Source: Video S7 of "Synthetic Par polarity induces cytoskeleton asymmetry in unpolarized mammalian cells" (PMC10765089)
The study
The authors use designed two-component protein arrays to cluster a chosen protein at the cell surface from outside. They work mainly in NIH/3T3 mouse fibroblasts, which are normally unpolarized, and ask what Par complex proteins (Par3, Par6, aPKC) placed in a cap at the cortex do during division.

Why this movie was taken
It is one of a set filming cells with different proteins in the cap. The cells stably express GFP-Par3, a transmembrane anti-GFP nanobody construct that links it to the arrays, and a weak far-red microtubule marker (Jupiter-iRFP670). After array assembly, cells were held in mitosis with nocodazole for over 12 h, then imaged live by spinning disk confocal after the drug was washed out. Images are maximum projections. The signal labelled GFP-Par3 is shown in a black-red-white colour scale; the array component also carries GFP. A thin white line outlines the cell. The clock runs from 00:00 to 39:00, apparently min:s. The scale bar length is not given for the movie.

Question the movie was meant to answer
How does the cell divide in relation to the position of the cap, and where does the GFP-Par3 signal go?

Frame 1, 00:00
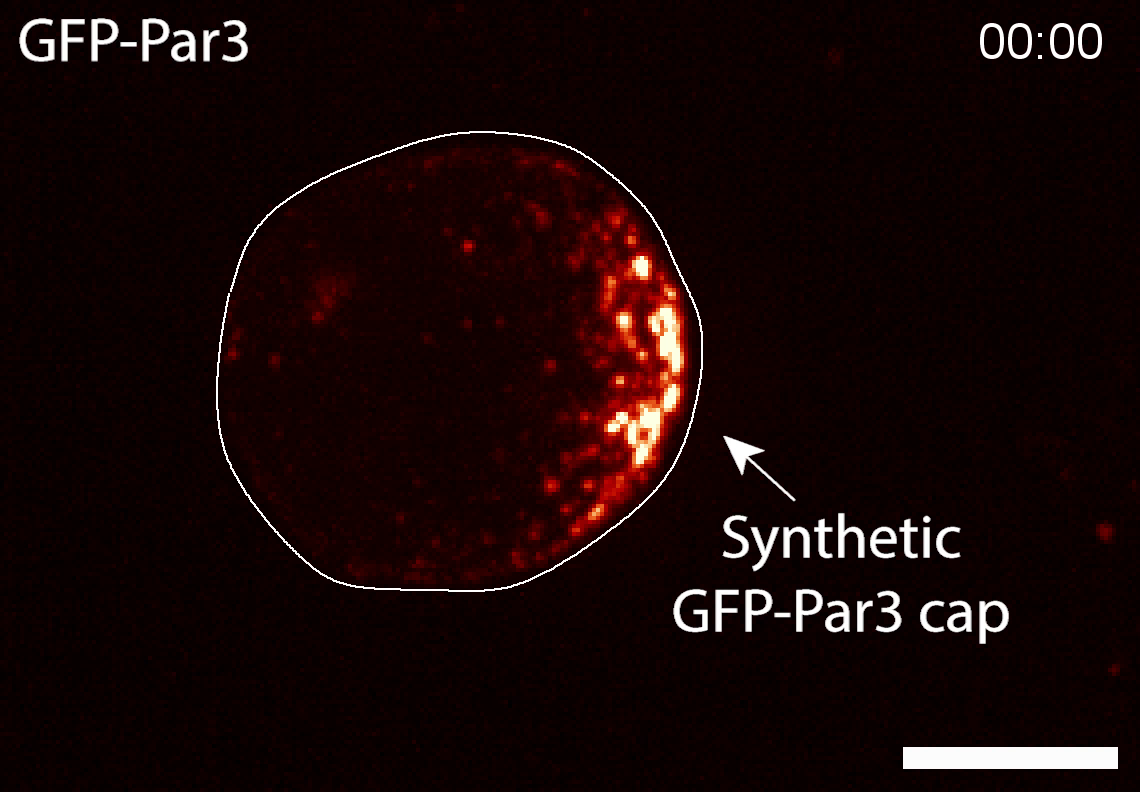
This fibroblast has been given a polarity axis it normally lacks. Designed protein arrays outside the cell bind the transmembrane anti-GFP nanobody construct, and the construct's link to GFP-Par3 clusters Par3 under the membrane. In naturally polarized cells such as fly neuroblasts and the worm zygote, Par3 is an oligomerizing scaffold that works with Par6 and aPKC to mark one cortical domain, and such domains can guide spindle position and the unequal inheritance of fate factors. The experiment asks whether Par3 concentrated in a cap is enough to bias division in a cell without that machinery already polarized.

The cell is rounded, consistent with the mitotic arrest. Nocodazole has kept it from building a working spindle, so the checkpoint has held it before anaphase; with the drug gone, microtubules should be regrowing, though this channel cannot show them. The cap is already established: dense, partly fused clusters occupy one side of the cortex and thin into separate puncta at its margins, while the opposite half holds only a few dim puncta and a faint diffuse patch. In this system clusters are spread evenly over adhered interphase cells and coalesce into one cap on round mitotic cells (PMC7617542), so the cap probably formed as this cell rounded; what gathers the clusters is not shown here. Because the array also carries GFP, the signal reports array plus Par3, not Par3 alone. The cell shows no furrow, so no division axis is visible yet.

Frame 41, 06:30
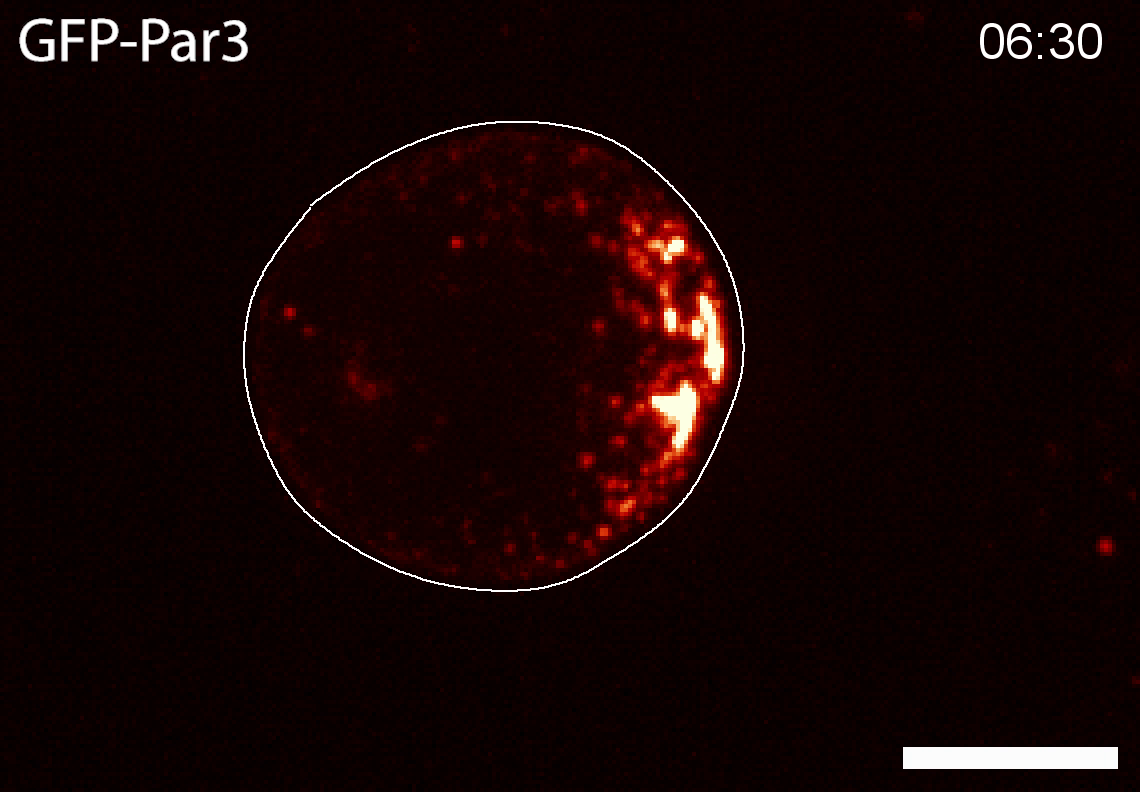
The cell is keeping its imposed axis while it stays in mitosis. Six and a half minutes on, the cap still sits on the same side and the opposite cortex is still nearly bare. Free membrane proteins would spread by diffusion over this time, so the persistence suggests that the arrays, perhaps helped by Par3's own oligomerization, hold the molecules in large, slow-moving assemblies.

Within the cap, the clusters have become more compact. The brightest signal now lies mainly in two large, solid patches, where before there were several smaller clusters, some with dark centres. Cortical actomyosin is probably pushing neighbouring clusters together, although a slight roll of the cell could also make them overlap in the projection.

The cell remains round, with no furrow or clear elongation, so it has not visibly entered anaphase. It is probably rebuilding its spindle and attaching chromosomes until the checkpoint is satisfied. Whether that spindle is aligning with the cap cannot yet be judged.

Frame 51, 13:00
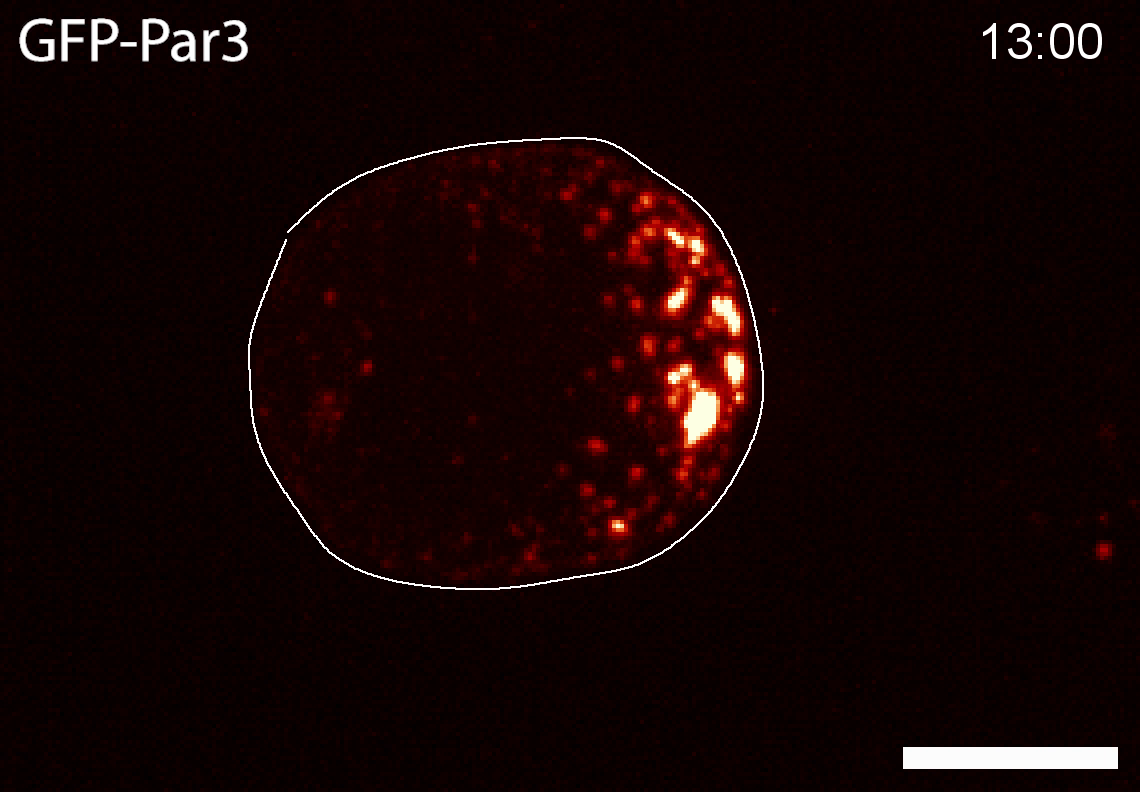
The cell may be starting to leave its mitotic arrest: it has become slightly longer along the axis through the cap and narrower across it, with flatter flanks. In other animal cells, anaphase brings spindle elongation, polar cortex relaxation and equatorial tightening. The change is small and no furrow has formed, so a shape fluctuation remains possible. If it grows, one future pole will lie at the cap.

The cap remains on its side, but its assemblies have loosened. The long patch at the cell edge is now two separate patches, and distinct puncta stand apart where the signal was more continuous. This weakens the earlier idea of steady compaction: neighbouring clusters were probably only crowded together, not permanently fused. Stretching or reorganizing cortex could be pulling them apart, although a slight roll could also separate overlapping clusters in projection. The opposite cortex stays nearly bare, so this local rearrangement has not erased the imposed polarity.

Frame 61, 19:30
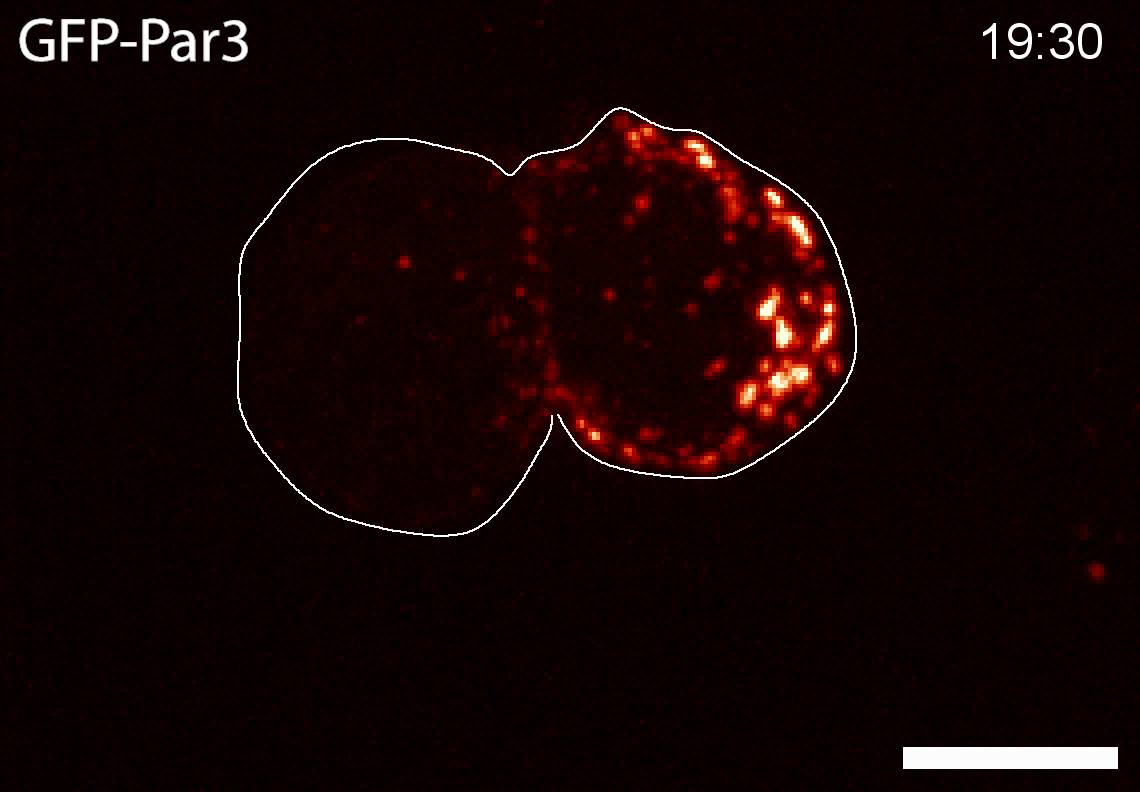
The cell has entered cytokinesis and is dividing along the cap's axis. A furrow cuts in from both flanks, narrowing the waist to about half the former width, so anaphase began within this interval or just before it; the slight elongation at 13:00 was probably its start. Since the spindle normally tells RhoA where to build the contractile ring, the furrow implies a spindle pointing roughly at the cap. Par3 may have helped orient it, perhaps through dynein-linked cortical pulling, but one cell cannot exclude chance.

Nearly all GFP-Par3/array signal lies in one forming daughter, with only sparse puncta in the other. The largest patch has broken into smaller clusters, and puncta now line much of that daughter's cortex up to the furrow, where a faint row crosses the waist. Polar cortex stretching and flow toward the ring probably spread them. The small bulge beside the furrow could be a bleb. The two halves look broadly similar in size.

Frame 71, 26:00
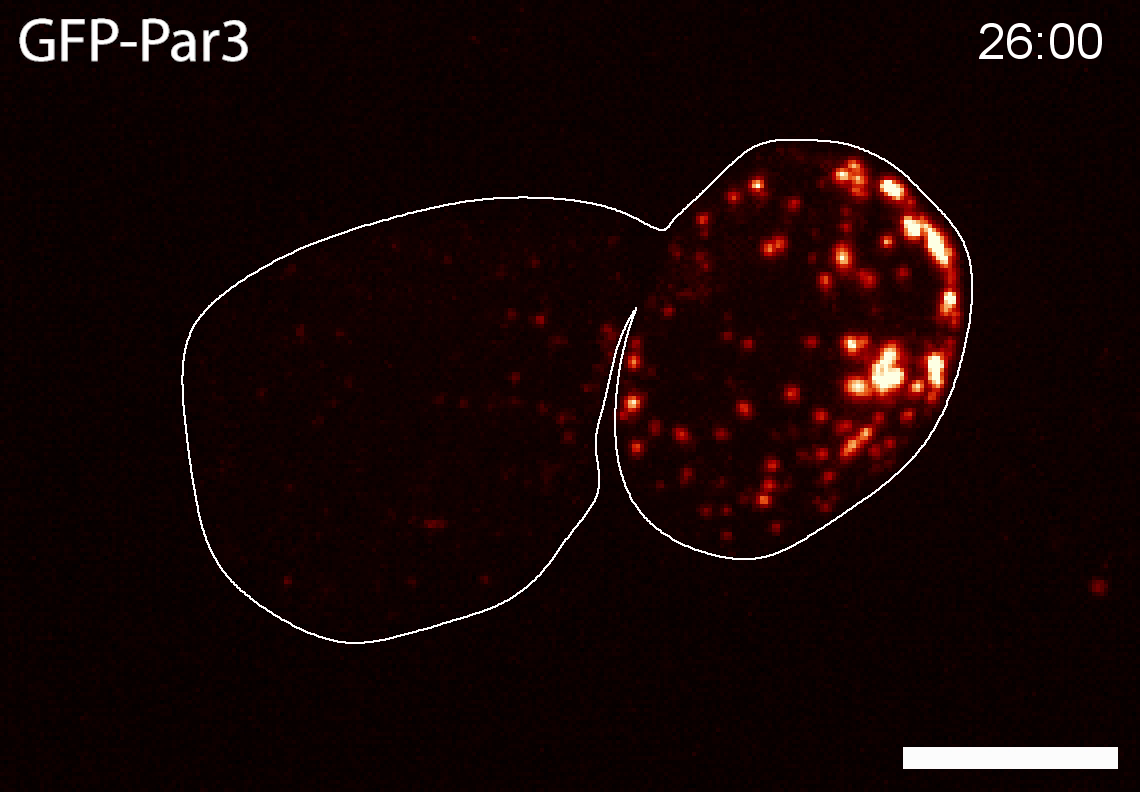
The dividing cell is finishing ring closure and sealing the Par3 cap into one daughter. The connection has shrunk to about a third of its width at 19:30, mostly because the furrow cut deeply from one flank, leaving a narrow cleft. Such one-sided ingression is common in animal cells and probably reflects uneven ring contraction or adhesion, so it need not come from Par3. The daughters are still joined.

Bright puncta now line the cap daughter's side of the cleft. The brightest are several times brighter than any punctum in the faint row that crossed the waist, so they are probably clusters from the flank beside the furrow that the cleft has cut past, not that row itself. Only dim puncta lie on the other side, so inheritance remains strongly unequal. At the cap pole, some clusters have regrouped into a compact patch while separate puncta dot the rest of that daughter. Array clusters in this system resist endocytosis (PMC7617542), so most are probably still on the surface.

Both outlines have enlarged, probably as the daughters begin flattening and spreading. The Par3-poor one grew more, by about half, and its outline is now about 40% larger than its sister's, but a projected outline cannot establish unequal volume.

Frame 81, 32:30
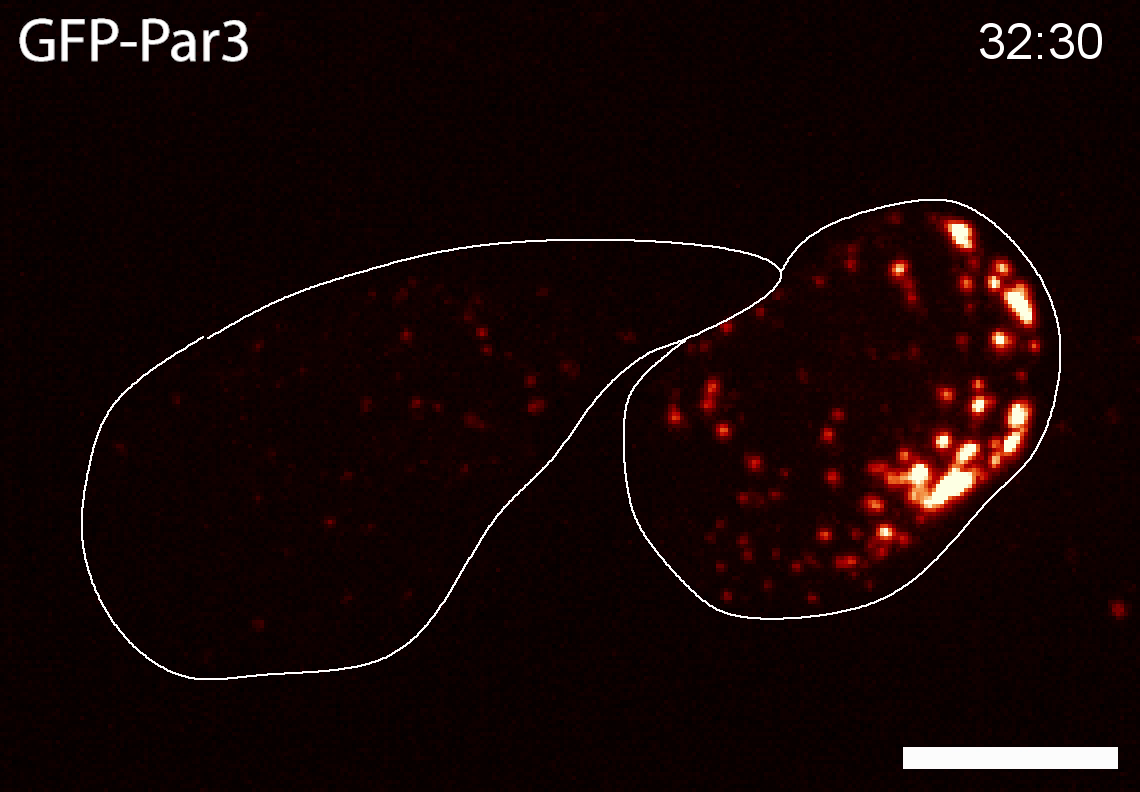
The two daughters now appear separated by a complete boundary: the remaining connection has closed and the cells meet along a slanted contact about twice as long as the earlier bridge was wide. Ring constriction is therefore probably finished and the cells are pressing together, leaving sealed inheritance apart from perhaps a thin midbody bridge. In other mammalian cells abscission often comes much later, and the outline cannot show whether it has happened.

The cap has passed almost entirely to one daughter. Its bright clusters remain on the side away from the sister, only faint puncta mark the new contact, and the sister holds sparse, dim puncta. Within the cap, the arc at the pole has split into separate patches, while a large cluster now lies against the cell edge; cortical remodelling or a slight roll could explain this.

The daughters are also changing differently. The Par3-poor one has become markedly longer and tapers toward the contact, probably respreading on the substrate, whereas its sister keeps a compact shape. The sister is nevertheless widening too: its outline has grown by roughly a quarter since 26:00, against about a tenth for the Par3-poor cell, so the difference in outline is shrinking. That fits respreading at different times better than a fixed size difference, although outlines do not measure volume. Whether Par3 causes the difference in shape is unknown.

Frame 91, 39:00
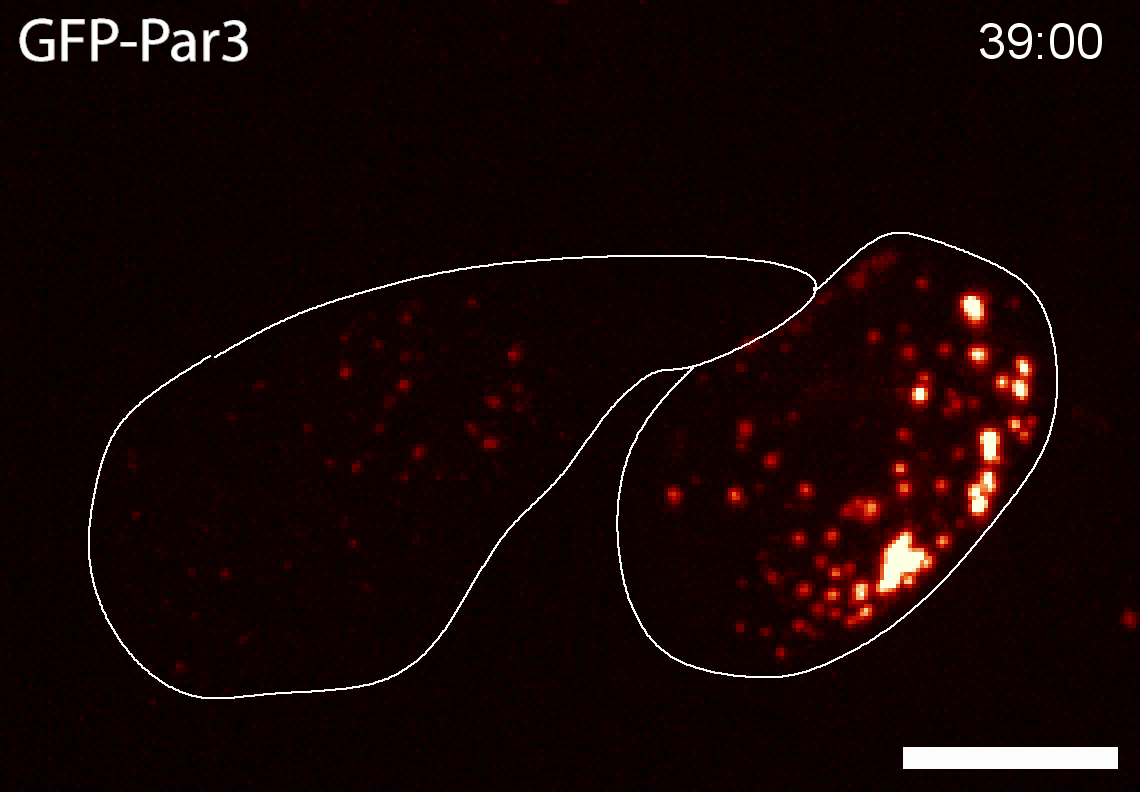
Division has left one Par3-rich and one Par3-poor daughter, and this unequal inheritance holds as both begin to reshape. The Par3-rich cell keeps nearly all the bright clusters, mostly away from its sister. The sister has only dim puncta, with no sign of a new cap. The arrays' large assemblies and the closed boundary probably prevent re-equalization.

Within the cap, the lower clusters have gathered into one compact patch, while others remain separate. The patch and the upper clusters have shifted the same way around the cell, by roughly 10 to 20 degrees, although the outline itself has not turned, suggesting a slight roll or cortical drift. Some clusters now lie farther inside the outline, most simply because the margin is spreading past them; uptake is less likely because array clusters in this system resist endocytosis (PMC7617542).

The contact has lengthened slightly as the sister's tip extends along its partner, probably through adhesion and respreading. The Par3-rich daughter is now more angular too, weakening the earlier contrast in shape. The division followed the cap's axis, but this cell alone cannot show that Par3 oriented it, nor whether the daughters' fates differ.

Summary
Protein arrays outside this fibroblast gather GFP-Par3 beneath one side of its membrane, giving an unpolarized cell a cortical axis. At 00:00 the cell is rounded in mitosis with the cap already built. The cap stays on its side through 06:30 and 13:00 while its clusters merge and separate, probably as the cortex moves beneath large, slowly diffusing assemblies. Slight elongation along the cap's axis at 13:00 probably marks early anaphase. By 19:30 a furrow crosses that axis, and clusters have spread over much of the cap daughter's cortex, probably by polar stretching and flow toward the contractile ring; fly neuroblast Par caps also break into patches that spread to the furrow (PMC6524966). The connection narrows by 26:00, largely from one flank, and appears closed by 32:30, although a midbody bridge could persist. Through 39:00 the bright clusters remain in one daughter, while the other holds only dim puncta. The Par3-poor daughter widens and lengthens first, probably by respreading, and its sister then widens too. Thus a cortical asymmetry set before division became a difference between sisters.

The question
The cell divides along the axis through the cap: the division axis at 19:30 lies within about 5 degrees, in projection, of the cap's direction at 13:00. Nearly all the GFP-Par3/array signal, about 98% of what is displayed, enters the cap-side daughter, and it remains there at 32:30 and 39:00; the authors label the outcome asymmetric cap segregation. The movie answers both descriptive questions clearly for this cell. It answers only partly whether Par3 directs division. In the study's companion movies, cells with Par6 or aPKC caps also pass the cap to one daughter, whereas the cell with a GFP-only cap furrows through the cap and shares it between daughters. An array cap alone therefore need not align division or stay in one cell, which favours a role for the Par proteins. Par3 binds a dynein subpopulation that orients spindles in other mammalian cells (PMC5431351), a plausible route. Still, these are single cells, the spindle is not shown, and the cap might respond to a pre-existing axis. Because the array also carries GFP, its retention cannot be separated from Par3's own. Many cells with each cap are needed.

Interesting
1. The cap breaks up and spreads between 13:00 and 19:30, yet stays in one daughter. Anaphase cortical flow or stretching could disperse clusters while the furrow limits their exchange. The spread is clear, its cause uncertain. Tracking clusters alongside labelled myosin, with acute myosin inhibition after anaphase onset, would test this.

2. The Par3-poor daughter's outline is about 40% larger than its sister's at 26:00, but only about 20% larger by 32:30 and slightly less at 39:00. The sisters start nearly equal at 19:30, so the Par3-poor cell may simply respread sooner; a lasting volume difference or a Par3 effect is speculative, since adhesion could differ by chance. Three-dimensional volume and adhesion measurements across many sister pairs, with control caps, would distinguish these.

3. Dim puncta in the Par3-poor daughter rise from about 17 at 19:30 to about 40 from 26:00 onward, while the cap-free half held about 30 before division. They could be a few inherited clusters brought into view as the cell flattens, small clusters gathering, or internal GFP-Par3; uptake of arrays is less likely because the clusters resist endocytosis (PMC7617542). I am moderately sure of the change, unsure of its source. Photoconverting the cap, combined with an endosome marker and surface-only array labelling, would help.

